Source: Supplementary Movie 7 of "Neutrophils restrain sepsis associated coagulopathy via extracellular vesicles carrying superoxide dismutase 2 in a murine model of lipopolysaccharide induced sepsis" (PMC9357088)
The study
The authors inject mice with bacterial lipopolysaccharide (LPS) to model sepsis, and test what circulating neutrophils do to blood clotting and to the vessel lining. They use cell transfer, mouse genetics and imaging in living animals.

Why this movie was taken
To watch neutrophils and their mitochondria directly inside liver vessels of a living, anaesthetised mouse by two-photon microscopy. The mouse is PhAMfloxed × Mrp8-Cre, so neutrophil mitochondria carry Dendra2 (green). Injected antibodies label Ly6G on the neutrophil surface (red) and CD144 (VE-cadherin) on the vessel endothelium (blue). Green and red together look yellow. There is one panel. The printed clock runs from 0 to 287 s; the interval between images is not stated. Scale bar 7 µm. The text does not say whether this mouse received LPS.

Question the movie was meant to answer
How do neutrophils, their surface label and their mitochondria behave over time within liver vessels?

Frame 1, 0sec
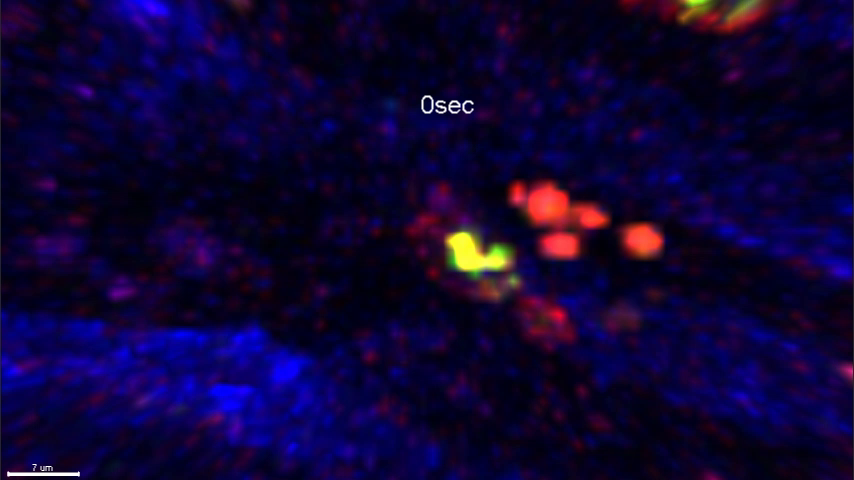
Neutrophils patrol the liver through narrow vessels lined by endothelium, where in other work they slow, adhere and crawl, especially during endotoxaemia, and can shed membrane vesicles as they go (PMC10897202). Here Dendra2 marks the mitochondrial matrix inside neutrophils, Ly6G their outer membrane, and CD144 the endothelium, so the movie can test whether membrane and mitochondria travel together or part company.

At the start, patchy CD144 flanks a darker channel that is probably the lumen, although the boundary is incomplete. Within it lies a compact, bent cluster of Dendra2-positive mitochondria about 6 µm long, overlapping strong Ly6G signal. Matrix and surface should not truly coincide, so the overlap probably reflects membrane lying above or beside mitochondria within the optical resolution, or some photoconverted Dendra2. Fainter Ly6G outlines an elongated neutrophil around this cluster. At one end the outline narrows to a neck and continues into a patch about 5 µm across with weak Dendra2, probably a bulge of the same cell, though a second body pressed against it is possible. Another neutrophil, cut off at the edge of the field, carries mitochondria amid Ly6G.

Beside the central cell sit several rounded, very bright Ly6G-channel bodies, roughly 2–4 µm across. Their weaker, even signal in the other channels shows no mitochondrial pattern and could be spill-over or autofluorescence, so membrane remnants and antibody taken up by another cell are only candidates. One frame cannot show their origin, the cells' movement, or LPS exposure.

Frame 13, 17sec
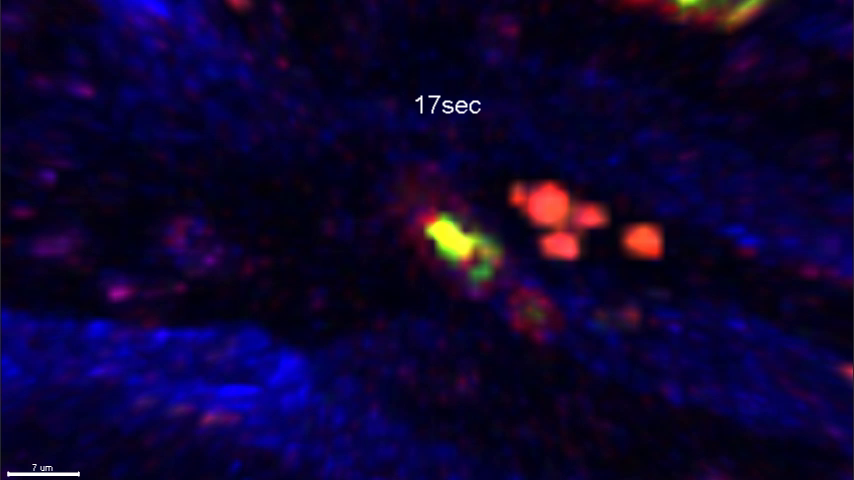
The central neutrophil is probably crawling along the vessel wall, and its mitochondria are rearranging as it goes. The bright mitochondrial cluster barely moves in the first few seconds, then advances to cover about 2.5 µm by 17 s, roughly 9 µm/min on average. That is a crawling pace, far slower than free flow. Faint Ly6G lies ahead of and around the cluster and shifts the same way, so membrane and mitochondria are still travelling together.

The bent cluster straightens along the direction of travel, and its dimmer part spreads into a small curved strand behind, probably as cytoskeletal forces and cell-shape changes pull on it. Farther back, the rounded Ly6G patch shows clearer Dendra2 and follows by about 2 µm. Ly6G runs unbroken through a narrow neck between the neutrophil and this patch, so it is probably a bulge at the cell's trailing end that carries some mitochondria.

The Ly6G-bright bodies keep their positions and shapes while this cell moves. This argues against their being its out-of-plane parts and suggests they are anchored, perhaps stuck to the wall or held by another cell. No separation is visible.

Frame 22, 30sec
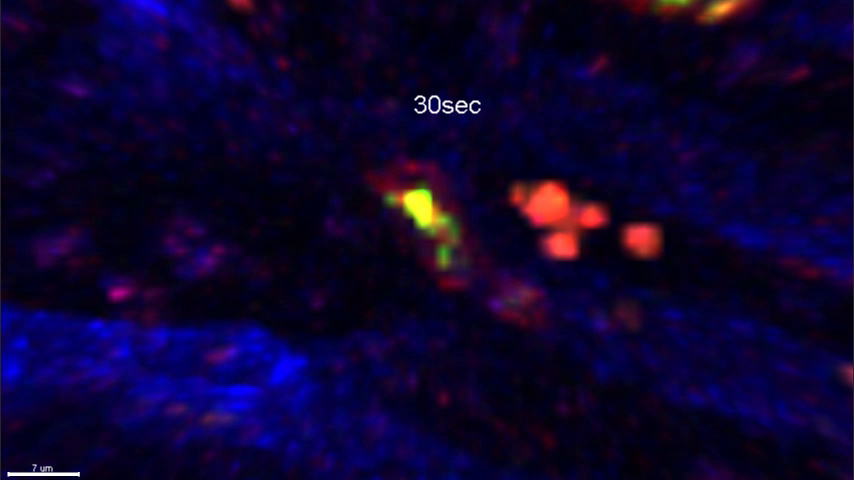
The central neutrophil keeps crawling and speeds up, stretching the membrane that joins it to its rear bulge. Its mitochondria advance about 4 µm in 13 s, nearly 20 µm/min against roughly 9 before. They move in fairly even increments along the same path, still far slower than free flow, which fits adhesion-based crawling, though flow may help push the cell.

Ly6G outlines an elongated cell with its front ahead of the mitochondria. The bright cluster shortens while the dimmer Dendra2 strand extends behind it, and a small Dendra2 spot appears ahead. The mitochondria are probably being redistributed as the cell stretches, although tilt out of the focal plane could contribute.

The rear bulge follows in the same direction but moves only about 2 µm, so it falls farther behind, the distance from it to the main mitochondria growing from about 10 to 13 µm. The Ly6G neck thins but remains visible, as expected if the bulge is dragging while still attached. Its Dendra2 varies but persists. No separation is visible, and the Ly6G-bright bodies remain fixed.

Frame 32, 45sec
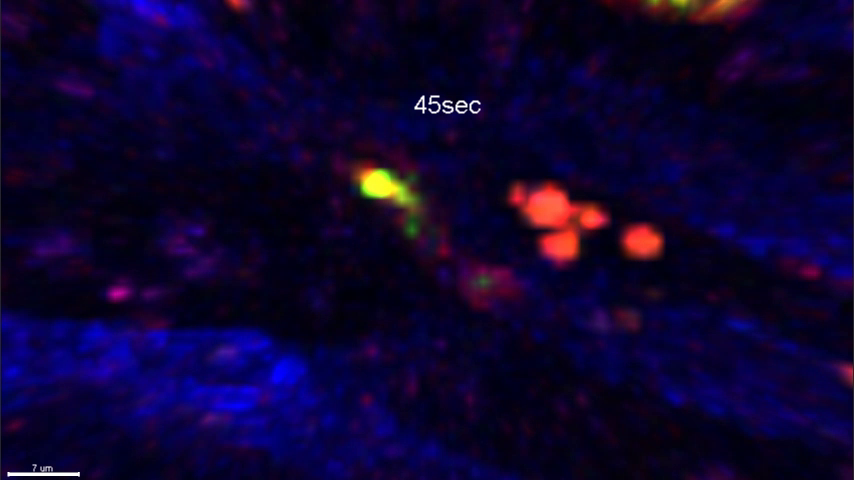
The neutrophil keeps crawling at nearly the same pace, drawing the membrane between it and the rear bulge into a thin strand. Its main mitochondrial cluster advances about 4 µm in 15 s, roughly 18 µm/min, in fairly even steps. The rear bulge covers about 3 µm in the same direction, so it still lags, but less than before. A beaded line of faint Ly6G bridges the two, consistent with a stretched membrane tether like those drawn out behind migrating cells in other work.

Inside the bulge, Dendra2 sharpens into a small spot, suggesting that some mitochondrial material sits in this rear piece and has come into focus or gathered there. Meanwhile the leading mitochondria become compact, and the dim strand behind them shortens and fades, probably by being drawn forward or tilting out of focus. The Ly6G rim ahead also thins, leaving mitochondria close to the visible front. No piece separates, and the fixed Ly6G-bright bodies stay put.

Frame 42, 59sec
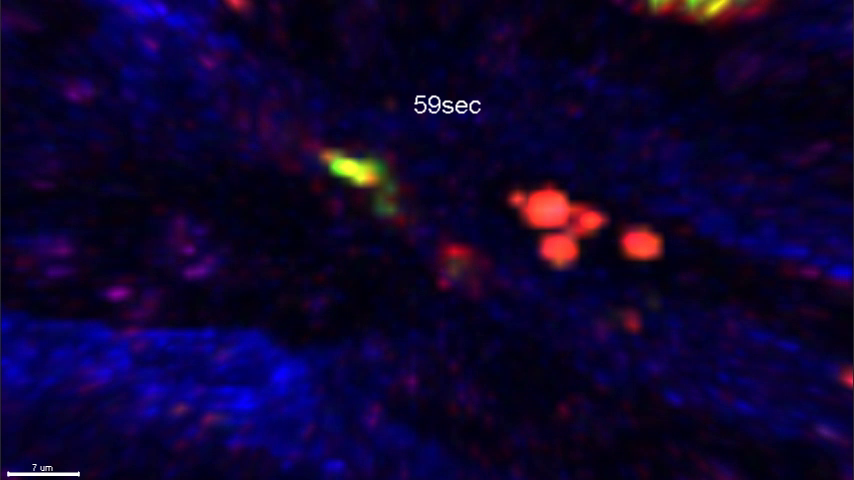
The neutrophil appears to part from its rear bulge: the membrane bridge between them thins and then drops out of view. The strand is still visible at about 49 s, weak at 55 s and almost indistinguishable from background by 59 s. Over the same seconds the bulge moves forward, about 4 µm in all and fastest at the end, then looks more compact. That is what a stretched tether releasing its pull would do, although a tether too thin to resolve, or tilted out of focus, may remain.

The main mitochondrial cluster advances about 3.5 µm in 14 s, slowing to roughly 14 µm/min, so the bulge briefly catches up slightly. The leading mitochondria stretch from a compact body into a narrow one aligned with travel, probably following the cell as it elongates. The dim Dendra2 strand behind them fades and then reappears inside the neutrophil, so its earlier fading more likely reflects tilt or focus than mitochondria being drawn forward.

In the rear body the Dendra2 spot weakens but stays above background, so it probably carries some mitochondria with it. Ly6G brightens at its leading edge at the end. The Ly6G-bright bodies stay fixed.

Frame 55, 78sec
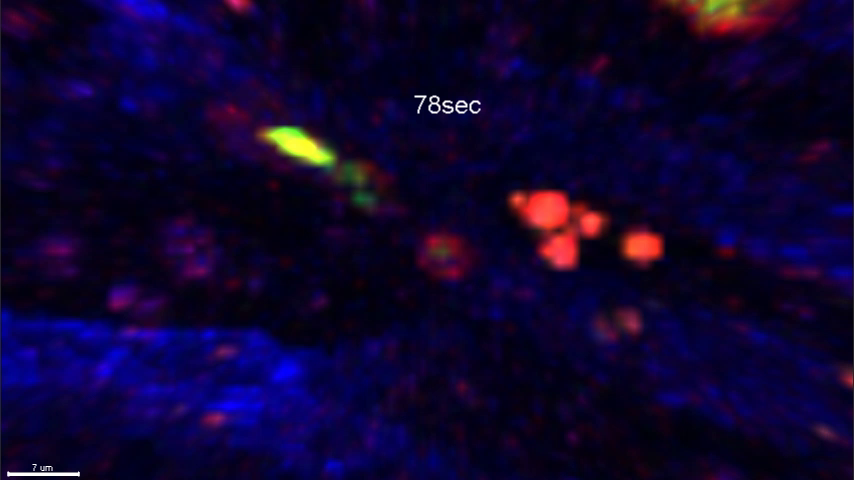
The neutrophil crawls away from its former rear bulge, leaving a rounded body that carries both neutrophil membrane and mitochondrial signal. The main mitochondria advance about 6 µm in 19 s, roughly 18 µm/min, and finish as a brighter spindle about 7 µm long, aligned with travel. The rear body moves less than 2 µm, so the gap widens from about 13 to 17 µm, and a dark stretch with almost no Ly6G opens behind the neutrophil's tail.

The body rounds up to about 5 µm across, with a Ly6G rim around a Dendra2 core that brightens as it comes into focus. This suggests membrane enclosing mitochondria, as expected for a large vesicle or cell fragment. At this size it exceeds the migrasomes described elsewhere, up to about 3 µm (PMC10897202), so a pinched-off piece of uropod is as plausible. Because it was joined to the neutrophil earlier, an unrelated cell passing through focus is less likely, though a tether too faint to see remains possible.

Between them, the dim Dendra2 strand separates into two weak spots lying within faint Ly6G, so these are probably mitochondria in the neutrophil's own drawn-out rear. The Ly6G-bright bodies stay fixed.

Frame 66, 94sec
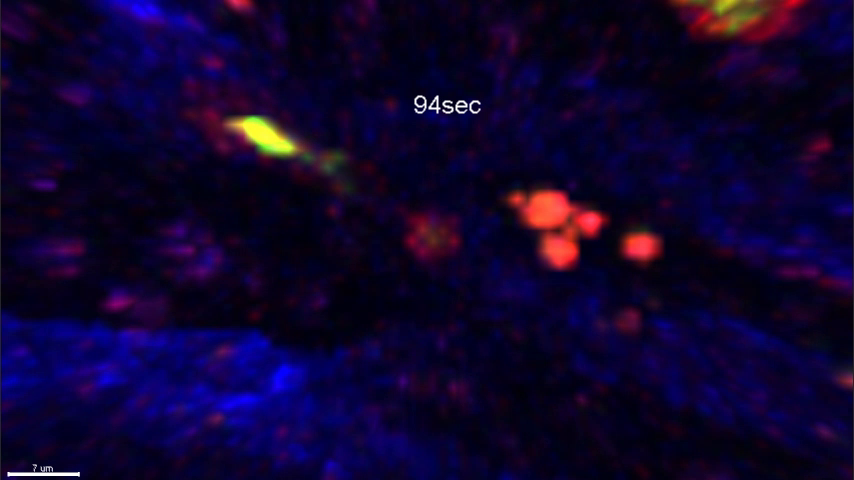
The neutrophil is still crawling, somewhat more slowly, with its mitochondria held in a dense body behind a leading margin of membrane. The main cluster advances about 3.5 µm in 16 s, roughly 13 µm/min. Faint Ly6G extends a few micrometres beyond it, as expected for an organelle-poor lamellipod. The mitochondrial spindle briefly becomes two-lobed, then narrows toward the front, probably because the cell is bending and squeezing its contents as it moves.

The two dim Dendra2 spots follow, and the nearer is now joined to the cluster by a faint bridge. This supports their being mitochondria in this cell's drawn-out rear rather than shed ones.

The rounded rear body moves about 2 µm the same way, so the gap widens only slightly, to about 18 µm. Ly6G in the gap is barely above background from about 84 s, so a very thin tether may still pull the body along; flow or its own contractility could also move it. Its Dendra2 core sharpens, then becomes diffuse but persists, while the Ly6G rim fills in and turns patchy, as a small membrane-bound body turning through focus would look.

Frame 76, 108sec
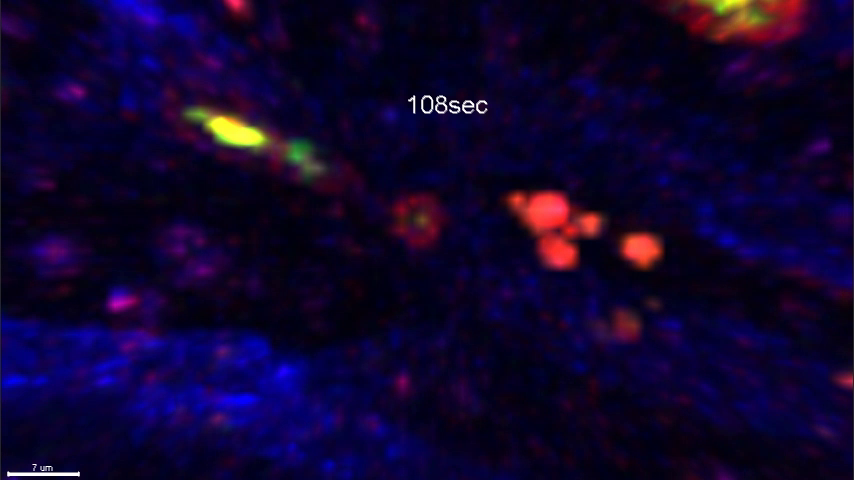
The neutrophil keeps crawling at about 12 µm/min, its main mitochondrial cluster advancing roughly 3 µm in 14 s, while some mitochondria now push into its front. A thin Dendra2 projection appears ahead of the cluster and strengthens over several seconds, where before there was mostly faint Ly6G. The leading margin is therefore less organelle-poor than it looked; mitochondria are probably being carried or squeezed forward as the cell narrows.

The trailing Dendra2 spots keep pace. A small lobe at the back of the cluster disappears as the nearer spot brightens, and the faint bridge is no longer visible. Mitochondria may have slipped backward, but tilt through focus could do the same. Faint Ly6G around and behind the spots still favours a drawn-out cell rear.

The rounded rear body still moves about 2 µm the same way, so the gap, near 19 µm, barely widens. Its Ly6G fills in, then again forms a rim around a small Dendra2 core, which fits a membrane-bound structure containing mitochondria. Only a trace of Ly6G crosses the gap, so a residual tether is possible but weakly supported. The Ly6G-bright bodies stay fixed.

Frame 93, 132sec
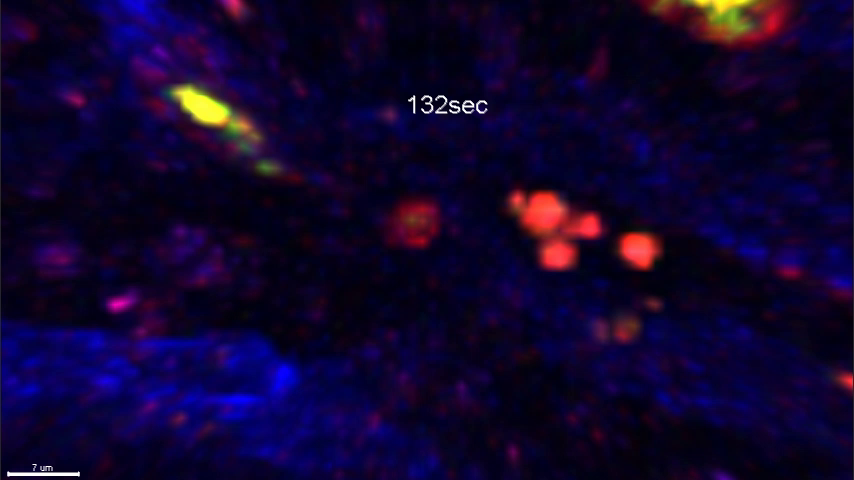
The neutrophil crawls on while the rounded body behind it stops, as expected once any remaining tether has let go. The main mitochondria advance about 4 µm in 24 s, roughly 10 µm/min with a brief stall midway, and their path bends toward the neighbouring CD144-positive area, probably as the cell follows the vessel wall. After about 112 s no Ly6G above background bridges the gap, and from about 117 s the body no longer follows, so the gap widens from about 20 to 23 µm. This is the strongest sign so far that the body is detached.

It is probably a large mitochondria-containing fragment from the neutrophil's rear, now resting against the endothelium. Its Dendra2 core briefly becomes a short streak, then blurs as Ly6G fills in the rim, probably from turning or focus.

The forward mitochondrial projection withdraws, reappears and merges with the cluster. Behind, Dendra2 and Ly6G form a patchy tail ending in a spot about 9 µm back, and a thin Ly6G strand extends beyond it toward the body without reaching it. That strand may be a retraction fibre, or what remains of the membrane that once joined them.

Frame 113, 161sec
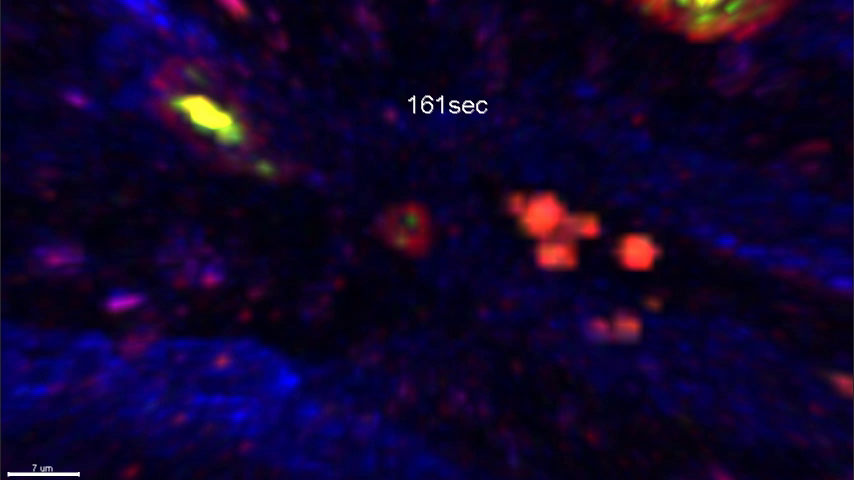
The neutrophil stops advancing and appears to spread at its front, the first clear pause in its crawl. Its main mitochondria creep forward by about 0.5 µm until roughly 145 s, then slip back by about 1 µm, more than the fixed Ly6G-bright bodies shift. The Dendra2 spot at the rear fades and returns in nearly the same place, so the tail is not catching up.

Late in the interval, faint Ly6G forms a broader outline around the mitochondria and a few micrometres ahead of them, with weak Dendra2 strands near its leading edge. The cell is probably flattening or extending a new protrusion while its mitochondria recoil, as crawling neutrophils do when they pause or choose a direction. More of the cell body tilting into focus could look the same.

With the front halted, the rounded body's gap closes slightly, to about 22 µm. The body shifts by barely 0.5 µm, while its Dendra2 resolves into small spots within the Ly6G rim, strengthening the case for enclosed mitochondrial material. No material is seen leaving the cell.

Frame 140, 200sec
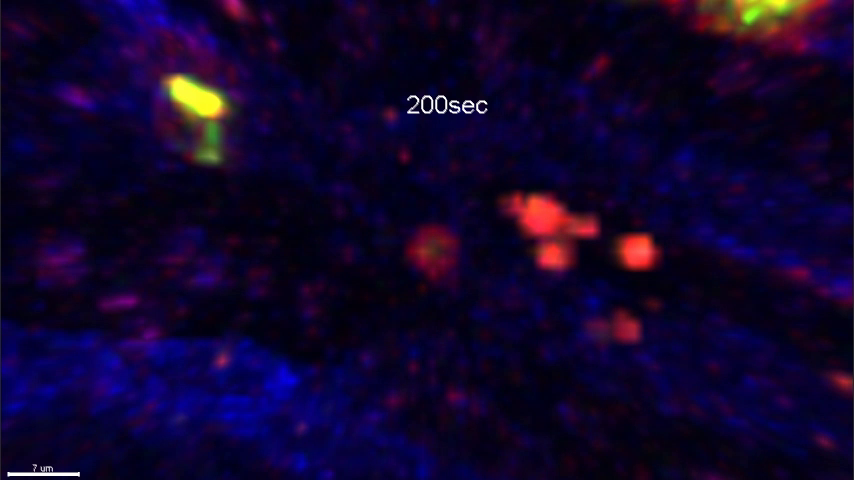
The neutrophil first gathers itself while paused, then resumes crawling. Until about 181 s its main mitochondria hardly move and round up, while the tail's Dendra2 spot keeps sliding forward, shortening the tail from roughly 8 to 6 µm. This is probably rear contraction catching up with an anchored front. The mitochondria then advance about 2 µm, mostly in the last several seconds, and elongate again. By the end a continuous Dendra2 strand joins the tail spot to the cluster, supporting trailing mitochondria that remain in this cell. The tail also swings sideways, so the cell has probably turned.

The rounded body now drifts steadily backward by about 3 µm, toward the still-fixed Ly6G-bright bodies, widening the gap to about 27 µm. It is therefore not firmly stuck, and it moves the opposite way to the neutrophil, which fits a detached fragment pushed by flow or creeping by itself. Its Dendra2 spots weaken within the Ly6G outline, perhaps through turning or focus. No further material visibly leaves the neutrophil.

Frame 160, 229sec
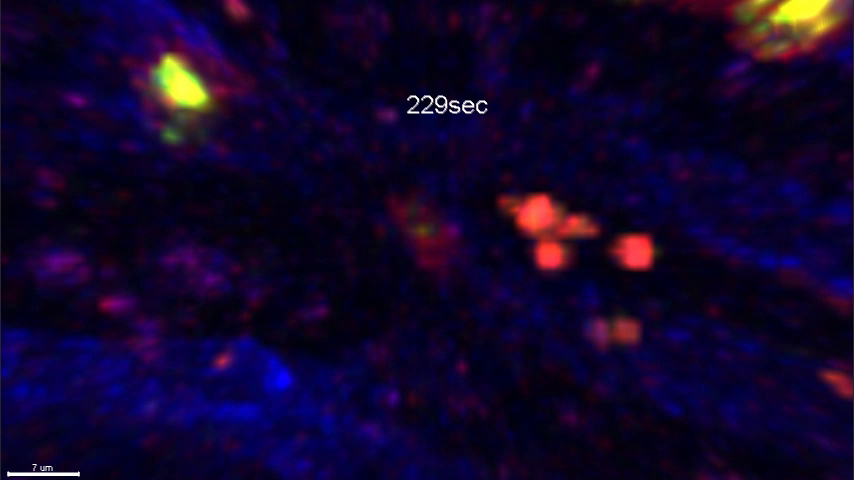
The neutrophil advances briefly, then pauses again with its rear drawn in. Its main mitochondria move about 2.5 µm by roughly 215 s, then hold or slip back slightly while the cluster becomes broader and less even. Meanwhile, the trailing Dendra2 strand shortens from roughly 6 to 4 µm, probably as the rear contracts and the cell rounds up. The strand ends as a spot that swings to one side, with faint Ly6G around it, so these mitochondria most likely remain in the cell. A weak Dendra2 projection at the front near 215 s does not last.

The detached body drifts backward by about 1 µm until roughly 219 s, then its signal dims and spreads forward over about 8 µm, its Ly6G and Dendra2 staying together. Its total Ly6G changes little, so the same material is spread out rather than lost. A small, loosely held body shifting back and forth faster than the time-smoothed images can follow would look like this; true stretching by flow or by its own contractility is also possible.

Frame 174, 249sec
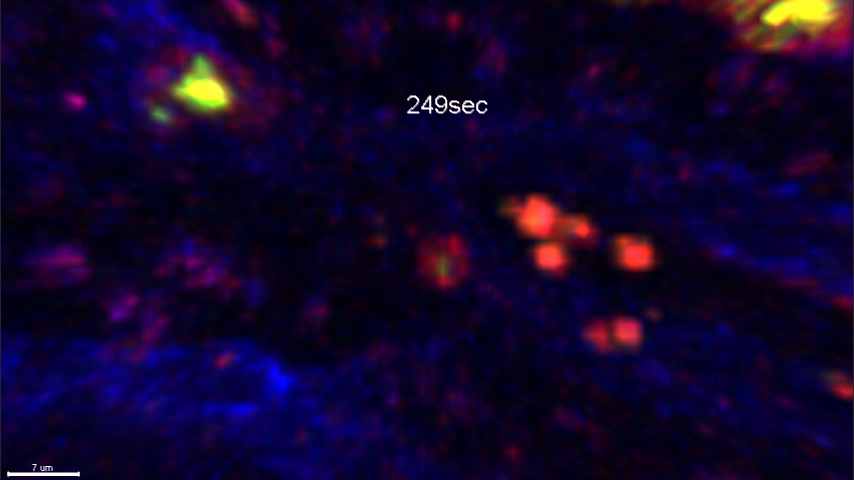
The neutrophil probably repolarises. From about 236 s its main mitochondria leave their earlier path and move some 2 µm sideways and partly back the way they came, at roughly 9 µm/min. Meanwhile the trailing Dendra2 spot swings the other way around the cell, staying about 5 µm from the cluster. Front and rear thus pivot together, supporting the view that these mitochondria remain in this cell. Faint Ly6G spreads ahead of the cluster on its new side, probably a fresh protrusion. The cluster rounds up, then becomes angular, and a Dendra2 spur appears on its flank at the very end, perhaps mitochondria being pulled out or tilting into focus.

The detached body briefly looks doubled, then by about 239 s is again a single rim about 5 µm across with a Dendra2 core, close to where it lay before, and stays put. A forward excursion and return, blurred by time-smoothing, would explain the doubling and the unchanged size; reversible stretching is the alternative. One fixed pair of Ly6G-bright bodies brightens without moving, so a focus shift may contribute. No new shedding is visible.

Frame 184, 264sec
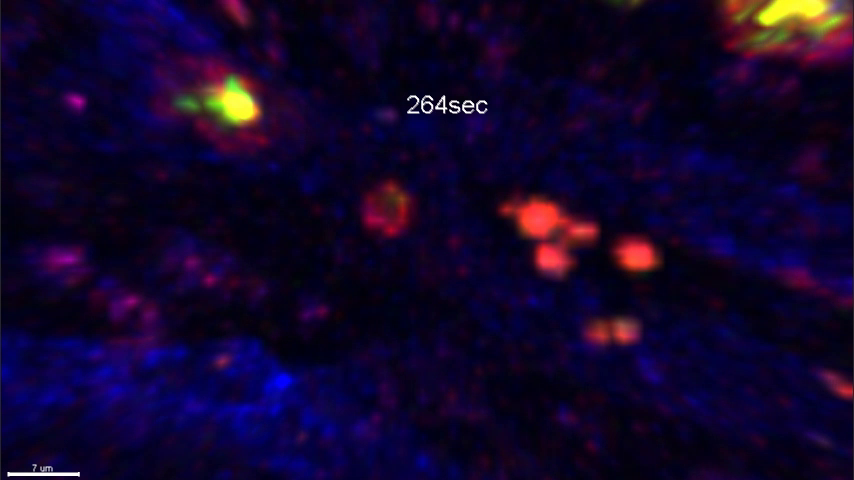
The neutrophil has reversed and is now crawling back toward the detached body, completing the repolarisation that began earlier. Its main mitochondria advance about 3.5 µm in 15 s, roughly 14 µm/min. The smaller Dendra2 spot swings in behind them and follows, joined by a faint bridge, so these mitochondria again trail within the cell. The cluster spreads into a triangle as the flank spur broadens, then becomes compact at its leading end, probably as the cell body contracts. Ly6G becomes clearer around it and ahead on the new side, consistent with a new front.

The body, meanwhile, hops about 7.5 µm toward the neutrophil. Ly6G appears at the new site by 253 s and strengthens, with Dendra2, while the old site fades and is nearly empty by 264 s. The new site gains about as much Ly6G as the old one loses, and the rim is about 5 µm across before and after, so this is probably one compact body moved quickly, its two positions overlapping through time-smoothing. Flow, or release from a weak attachment, could move it; a cell shifting its contents between two lobes is less likely. The Ly6G-bright bodies stay fixed, and no new shedding is visible.

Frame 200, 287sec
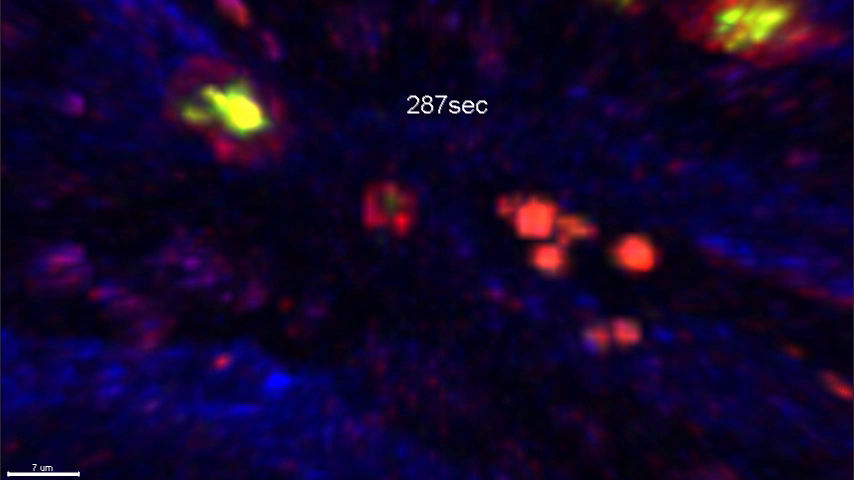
The neutrophil has nearly stopped and is rounding up, and its surface now encloses its mitochondria in full view. The main cluster advances about 1 µm, mostly in the first 4 s, then holds, so the reversed crawl was brief. Patchy Ly6G becomes a nearly complete outline about 12 by 9 µm, plausible for a whole neutrophil, though more of it may have come into focus. Trailing Dendra2 strands shorten, then lengthen again as a second finger appears, all inside this outline. That is the clearest support so far that these mitochondria stay in the cell.

The neutrophil at the field edge turns back: after drifting about 9 µm along the edge between 161 and 229 s, its mitochondria now shift about 4 µm the other way (roughly 11 µm/min) and separate into several strands, probably as it crawls and spreads.

The detached body stays put, about 17 µm from the neutrophil's mitochondria, its Ly6G concentrating into patches around weak Dendra2. It has kept both signals since it was joined to the neutrophil's rear, so it is probably a fragment that took membrane and a small share of mitochondria, while most mitochondria stayed in the cell. The Ly6G-bright bodies have stayed fixed throughout, and nothing links them to this cell.

